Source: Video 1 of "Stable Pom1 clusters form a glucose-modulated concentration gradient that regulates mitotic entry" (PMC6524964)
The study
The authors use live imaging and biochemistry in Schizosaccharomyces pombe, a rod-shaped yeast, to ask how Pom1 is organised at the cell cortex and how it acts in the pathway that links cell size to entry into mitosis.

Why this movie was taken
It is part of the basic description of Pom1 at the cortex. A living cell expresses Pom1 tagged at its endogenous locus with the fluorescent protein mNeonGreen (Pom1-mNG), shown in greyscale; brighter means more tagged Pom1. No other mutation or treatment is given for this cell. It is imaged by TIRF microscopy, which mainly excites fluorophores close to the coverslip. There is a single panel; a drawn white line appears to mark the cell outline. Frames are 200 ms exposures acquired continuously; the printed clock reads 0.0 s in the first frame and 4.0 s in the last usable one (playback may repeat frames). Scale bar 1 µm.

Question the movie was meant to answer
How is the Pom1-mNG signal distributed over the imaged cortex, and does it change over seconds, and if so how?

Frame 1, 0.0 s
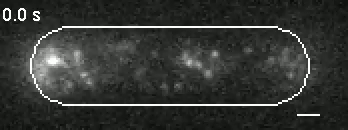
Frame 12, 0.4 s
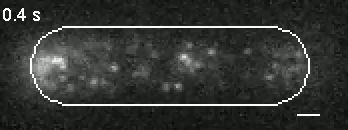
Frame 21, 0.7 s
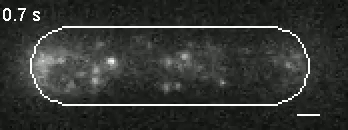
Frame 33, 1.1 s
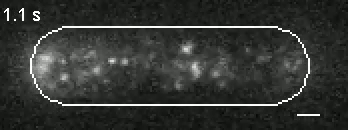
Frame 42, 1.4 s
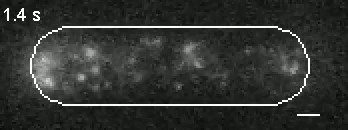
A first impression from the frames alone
Pom1 returns to the same cortical sites in the Pom1-poor half across most of the movie, including after gaps of a second or so. Seen: the dim site nearer the tip holds a punctum at 0.0, 0.3-0.4, 1.1 and 1.6-2.0 s. It looks empty for more than a second, then holds Pom1 again at 3.5-3.6 s at what looks by eye like the same position, to about 0.1 µm. The second site is occupied at 1.5-1.7, 1.9-2.1, 2.3, 2.5-2.6, 3.2 and 3.6 s, and a punctum lies within about 0.2 µm of it at 4.0 s. Earlier notes tested returns only over one step (5 of 42 against about 1% by chance); these gaps are longer. Inference: if Pom1 only clusters at random on lipid, position should be forgotten after a cluster is lost. Memory lasting seconds would imply a fixed landing platform such as a Cdr2 node, a lipid or ER-contact domain, or sparse Tea4. A dim cluster that never leaves, a blinking particle stuck to the coverslip, a camera defect, or my choosing the best-matching sites would look the same.

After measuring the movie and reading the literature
Pom1 patches linger; repeat landings look mostly chance
In one yeast cell, two spots said to be revisited by the protein Pom1 are mainly two long-lasting flickering patches, with one clear same-place return after about a second, and emptied places are refilled about as often as nearby empty places (9 of 32 against about 9 of 33).

Pom1 forms small clusters that land on the yeast membrane and leave within seconds. The first reader proposed that two places in the Pom1-poor half are revisited after gaps of about a second, as if the membrane remembered them.

The tests that would name a cause, such as a second cell, an untagged cell, or Cdr2, Tea4 and ER markers, cannot be run here. One cell for 4 s is all there is.

Of the two sites, one shows one clear return. The site nearer the tip carries a dim cluster from 0.0 to 2.0 s almost without break, so its listed visits are mostly one visit. It falls to about local background from 2.3 to 3.4 s and holds Pom1 again for two frames, within about 0.02 µm of the old place. The second site is empty for over a second, then hosts one flickering cluster from 1.2 to 3.3 s; the spot at 4.0 s lies about 0.19 µm away. Neither looks like a camera defect.

Is return commoner than chance? Counting all repeat visits gives about twice the expected number at long gaps, but this includes clusters that only dimmed. When a place must first go empty, 9 of 32 in the Pom1-poor half are refilled within 0.15 µm, against 9.2 of 33 nearby control places; a related test agrees there, though one whole-side setting reached p 0.033. Against this reading, very exact returns are raised: 3 of 13 emptied sites against 0.47 expected after longer visits, and 17 against 6.8 overall. That radius was chosen afterwards, and a stricter definition of empty gives 7 against 5.4. The 0.15 µm test often misses three artificial hotspots, so a few platforms could escape. Video 2, on synthetic lipid, shows no clear excess.

The best account is lingering, flickering clusters plus random landings in a crowded field. Site 1's return may be chance, a dimmed cluster that recovered, or a fixed platform; the movie cannot say.

The source paper does not test site memory in the text read, but Figure 4B plots Pom1 returning to the same kymograph rows after about 3 and 6 s beside Cdr2 nodes, and Figure 2D shows repeat occupancy on lipid. The authors expect repeated visits to nodes; mean dynamics are unchanged without Cdr2. The companion paper PMC6555594 describes dimming, brightening and same-place reappearance over short gaps. The finding is largely ordinary, and memory is unproven.

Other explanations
For the site 1 return (1 event), my estimates:
(a) Chance landing, about 40%. For: control landing rate 0.014-0.018 per frame within 0.15 µm, about 110 visit ends in the poor half, best-matching site picked by eye. Against: so close a match is unusual for one preselected site, and near-exact returns are somewhat raised.
(b) A dim cluster that never fully left, or dark fluorophores, about 40%. For: near-identical position; weak positive gap signal 3.5 ±0.8; stricter emptiness weakens the excess. Against: gap signal is within the spread of control positions; dark states not tested.
(c) Fixed landing platform (Cdr2 node, lipid or ER-contact domain, Tea4), about 15%. For: the near-exact excess (3 of 13 vs 0.47); Fig 4B shows Pom1 returning beside persistent Cdr2 lines. Against: no excess at 0.15 µm (9 of 32 vs 9.2 of 33); mean frequency, dwell and displacement unchanged in cdr2Δ, though that does not test position. Power is limited: p<0.05 in 1 of 4 trials with 3 injected hotspots, 3 of 4 with 6, 4 of 4 with 12. ER contacts and Tea4 are untested here.
(d) Coverslip particle or camera defect, about 5%. Against: spot width and no fixed spot outside the cell. A particle under the cell is not excluded.

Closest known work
PMC6524964 (source, opened): Fig 4B plots Pom1 returning to the same kymograph row after gaps of about 3 and 6 s. Same phenomenon, longer gaps, unremarked and not tested against chance.
PMC6555594 (companion eLife paper, opened at the relevant passages): nearest stated result. Pom1-GFP TIRF at 100 ms; clusters dim and brighten, one disappears temporarily at 1.2 and 1.8 s, one reappears at the same location 0.1 s after vanishing, lifetimes over 8 s, and isolated clusters are inferred to take up Pom1 from the cytosol. Same: flicker and same-place reappearance. Differs: short gaps, read as long-lived clusters exchanging molecules.
PMC4671060 (search result only, not opened): C2 domains on bilayers rebind after hops through solution; not site memory.
What is left as new: only the measured comparison with chance in this one cell, which is negative at 0.15 µm and unresolved within 0.06 µm.

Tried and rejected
Mean and median projections show about five bright spots, but their traces are mostly long occupancies with steps down. The track-pair test (about 2 x excess at long gaps) was not accepted as evidence of return because it does not require emptiness. The near-exact test first counted one return twice (12 vs about 4.1 within 0.06 µm, whole side); repeated counting each return once, and with one entry per visit: 3 vs 2.87 whole side and 3 vs 1.18 poor half for visits of 0.3 s or more, 3 vs 0.72 and 3 vs 0.47 for 0.6 s or more. Positive control by injected hotspots: a check. Literature searches on Pom1 clusters, Wee1 bursts, membrane rebinding, mNeonGreen dark states and ER contacts found no Pom1 site-memory test.

